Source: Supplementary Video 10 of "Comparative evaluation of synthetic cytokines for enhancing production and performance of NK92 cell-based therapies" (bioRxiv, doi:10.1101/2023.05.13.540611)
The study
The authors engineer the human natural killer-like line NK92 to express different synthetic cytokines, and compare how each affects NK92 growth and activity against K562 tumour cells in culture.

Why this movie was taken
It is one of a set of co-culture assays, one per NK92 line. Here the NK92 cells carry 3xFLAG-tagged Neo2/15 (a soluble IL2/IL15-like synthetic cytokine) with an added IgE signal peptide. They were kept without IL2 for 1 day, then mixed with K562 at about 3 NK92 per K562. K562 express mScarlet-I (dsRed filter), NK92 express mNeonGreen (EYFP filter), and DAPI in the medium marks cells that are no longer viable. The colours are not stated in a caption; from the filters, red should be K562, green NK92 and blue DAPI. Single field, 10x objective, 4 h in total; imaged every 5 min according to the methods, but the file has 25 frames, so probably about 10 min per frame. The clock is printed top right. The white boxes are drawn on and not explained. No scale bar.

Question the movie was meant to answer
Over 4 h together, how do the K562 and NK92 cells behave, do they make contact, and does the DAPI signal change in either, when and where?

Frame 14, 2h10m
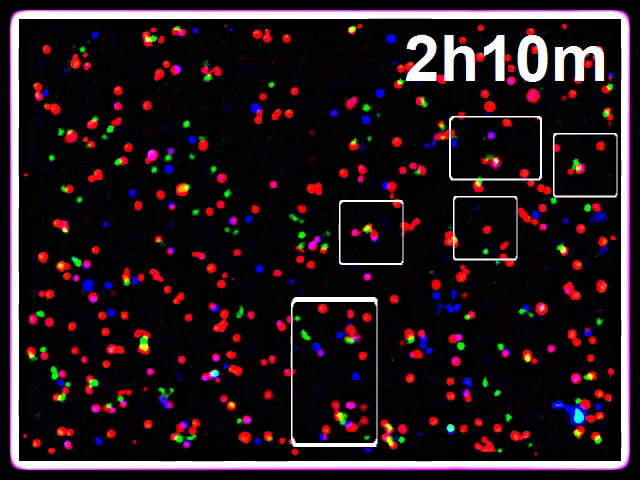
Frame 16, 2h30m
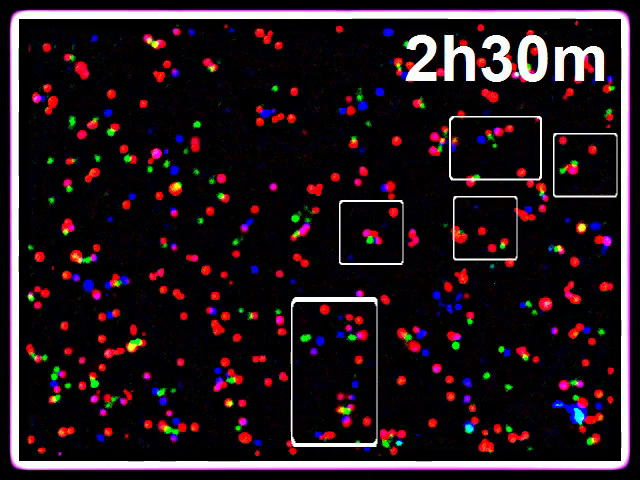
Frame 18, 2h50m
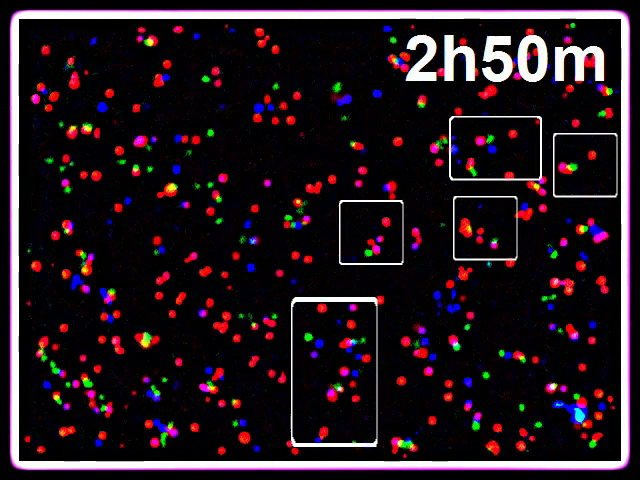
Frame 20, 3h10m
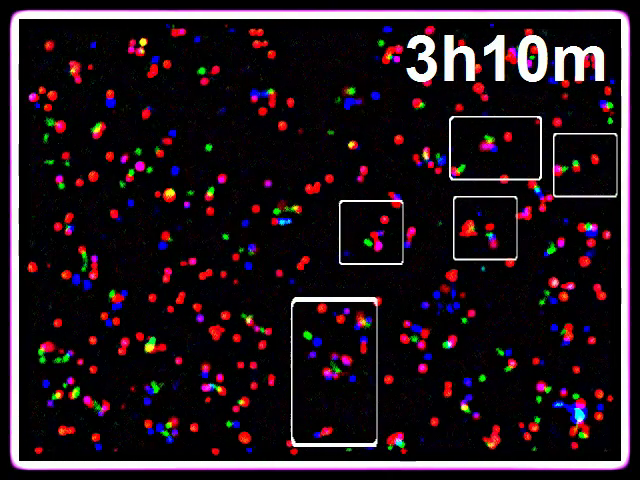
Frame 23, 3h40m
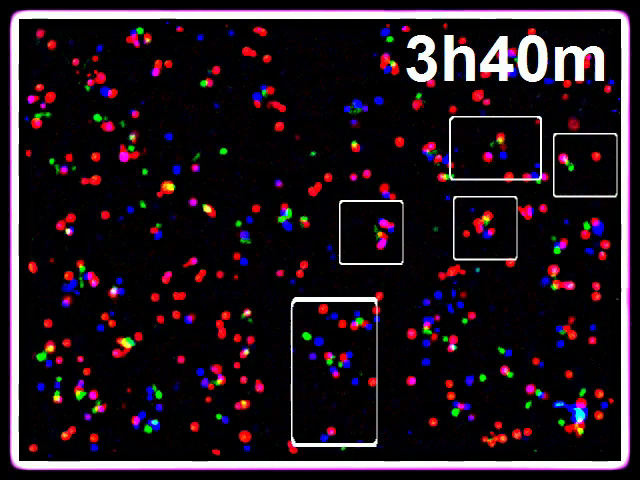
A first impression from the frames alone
Natural effector swap: a fast-killing NK92 joins a K562 clump that another NK92 has held for about 2 h without clear lysis. Seen: an NK92 overlies the K562 clump from about 2h00m, and the clump mostly excludes DAPI to at least 3h30m. In the same box, a second NK92 touches a K562 at 2h30m that is DAPI-positive by 2h40m. This NK92 then moves to the clump at about 3h30m to 3h40m. DAPI near the clump at 4h00m may belong to the earlier dead targets. Inference: one neighbourhood contains a near-immediate kill and a long failed contact, so culture conditions are unlikely to explain the difference. The late swap could separate a weak effector from resistant targets. If a proven killer also fails on the clump, target resistance or shielding by clumping becomes more likely. If it succeeds, the first NK92 was probably incompetent or depleted. The movie ends too early to decide.

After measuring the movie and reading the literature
Second NK92 joins an unkilled K562 clump
One natural killer cell stayed on a clump of leukaemia cells for about two hours without visible killing, while a neighbour touched a target that took up the death dye within ten minutes and later joined the first cell, but this is one event that ends two frames later, and field counts neither require nor exclude a difference between the two killers.

Two tests that would decide this finding cannot be run: the movie ends two frames after the cells meet, and it has no degranulation or z information.

What is seen is a single event. In one author-drawn box an NK92 sits on a K562 clump from 2h00 and moves about 41 px with it while a lone K562 beside it moves about 5 px, so the two are probably attached. The clump excludes DAPI to 3h30. Best links put this NK92 on a K562 from 0h20. A second NK92 touches a lone K562 at 2h30, which is DAPI-positive at 2h40; another K562 close by follows, which the first reader missed. By 3h40 the two NK92 have merged into one green object of about their summed area. The first does not leave, so this is a join, not a swap.

Does the contrast need unequal killers or resistant targets? Over the field, touched K562 convert more often than untouched ones at the same time (59 events of 1090 target-frames against 40.5 expected). K562 alone gave 0 of 6,291. Yet the chance per ten minutes is small and rises during the movie, from 1% to 8-10%. At those rates one touched target survives f13-f21 42% of the time; two targets held together 18%, four 3%. Quiet contacts of at least 10 frames occur in 25 of 191 long K562 tracks, above the 0-5 found with shifted positions. Conversion in the frame after first touch occurs in 13 of 266 contacts. Chance is therefore sufficient if the NK92 engaged one or two cells, and strained if it engaged all four.

Some measurements lean the other way. Old contacts convert slightly less than time-matched expectation in all three usable movies (13 against 17.7, 5 against 6.9, 3 against 5.2), none significant. Conversions are over-dispersed between NK92, but a conversion ends its own contact, so that test is biased. Unequal NK92 thus remain possible. Untouched K562 also convert here (76 of 2861), so the 'fast kill' may itself be coincidence. Shielding by clumping is not seen.

The join is uninformative: the two earlier dye-positive targets drift against the clump and total blue rises, falls and rises. Similar late double contacts gave 0/8 and 1/18.

The paper uses the video only to show cytotoxicity and plots populations. Mixed, failed and serial killing in NK-92 lines is already described. The event is real, of a familiar kind, and unresolved.

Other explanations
1. NK1 weak or depleted, or unequal NK92 competence generally (about 25%). For: hours on a clump without DAPI; the old-contact deficit in 3 of 3 movies; dispersion test. Against: each age test is non-significant, the dispersion test is biased, no granule readout.
2. DAPI in A unrelated to NK2's touch, or identity lost over the 16 px step (about 15%). For: untouched K562 also convert (76 of 2861 frames); of 135 V10 onsets 59 had contact in the preceding frame and 53 none in the tracked history, so about half or more of contact-frame conversions may be background. Against: K562 alone gave 0 of 6,291; timing in A is immediate; no other bright DAPI-negative NK92 nearby.
3. NK1 above the clump without a functional synapse (about 8%). For: 10x projection, no z. Against: shared 41 px travel.
4. Clump resistance or shielding (about 7%). For: DAPI-negative to 3h30. Against: contact hazard 0.054, 0.055, 0.063 with zero, one, two or more K562 neighbours (45/837, 13/237, 1/16); large clumps barely sampled.

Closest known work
Nearest: PMC5562680 (passages opened), NK-92MI with MCF7 in microwells: most NK cells in isolated wells failed to kill, about 10% killed every target contacted, and some killed after failed attempts. Same: mixed effectors in an NK-92 line, failed contacts. Differs: target, confinement, no second effector joining a held target. Left as new: one join of a DAPI-associated NK92 onto an unkilled K562 clump, with no readable outcome.
Others, passages opened: PMC4820656, 72% of resting primary NK cells killed none of at least 3 K562. PMC8385055, about 20% of NK cells killed the paired K562. PMC8976335, NK-92 serial killing of K562 (1.6 per effector at 8 h), chromium release; cited by the source paper. PMC1828617, most contacts lytic, few hyperactive cells. PMC3945532, an NK cell attached almost an hour after conjugation. PMC8410835, additive hits by successive CTL on solid tumour cells, binary killing in B lymphoma.

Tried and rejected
Clump shielding: no drop in hazard with K562 neighbours, large clumps undersampled.
Constant hazard over the movie: wrong; contact hazard rises from 0.012 to 0.077-0.100, so the untimed 35% survival figure was replaced by time-matched values.
Contact age: crude rates 0.061, 0.033, 0.049 hid a small time-matched deficit in old contacts.
Per-NK92 dispersion: significant but biased by censoring.
Two NK92 better than one: 2/34 against 57/1056 in V10, 1/64 against 16/967 in V9, no support, underpowered.
Shifted-position null: contact effect lost, long contacts 0-5.
V8: 76% of K562 read positive at 4 h without contact effect (0.063 against 0.056, p=0.43), so its DAPI cannot be read as contact killing.
Detector check: finds A's conversion, none in V4.
Cannot be run: raw channels, z, degranulation, longer follow-up.

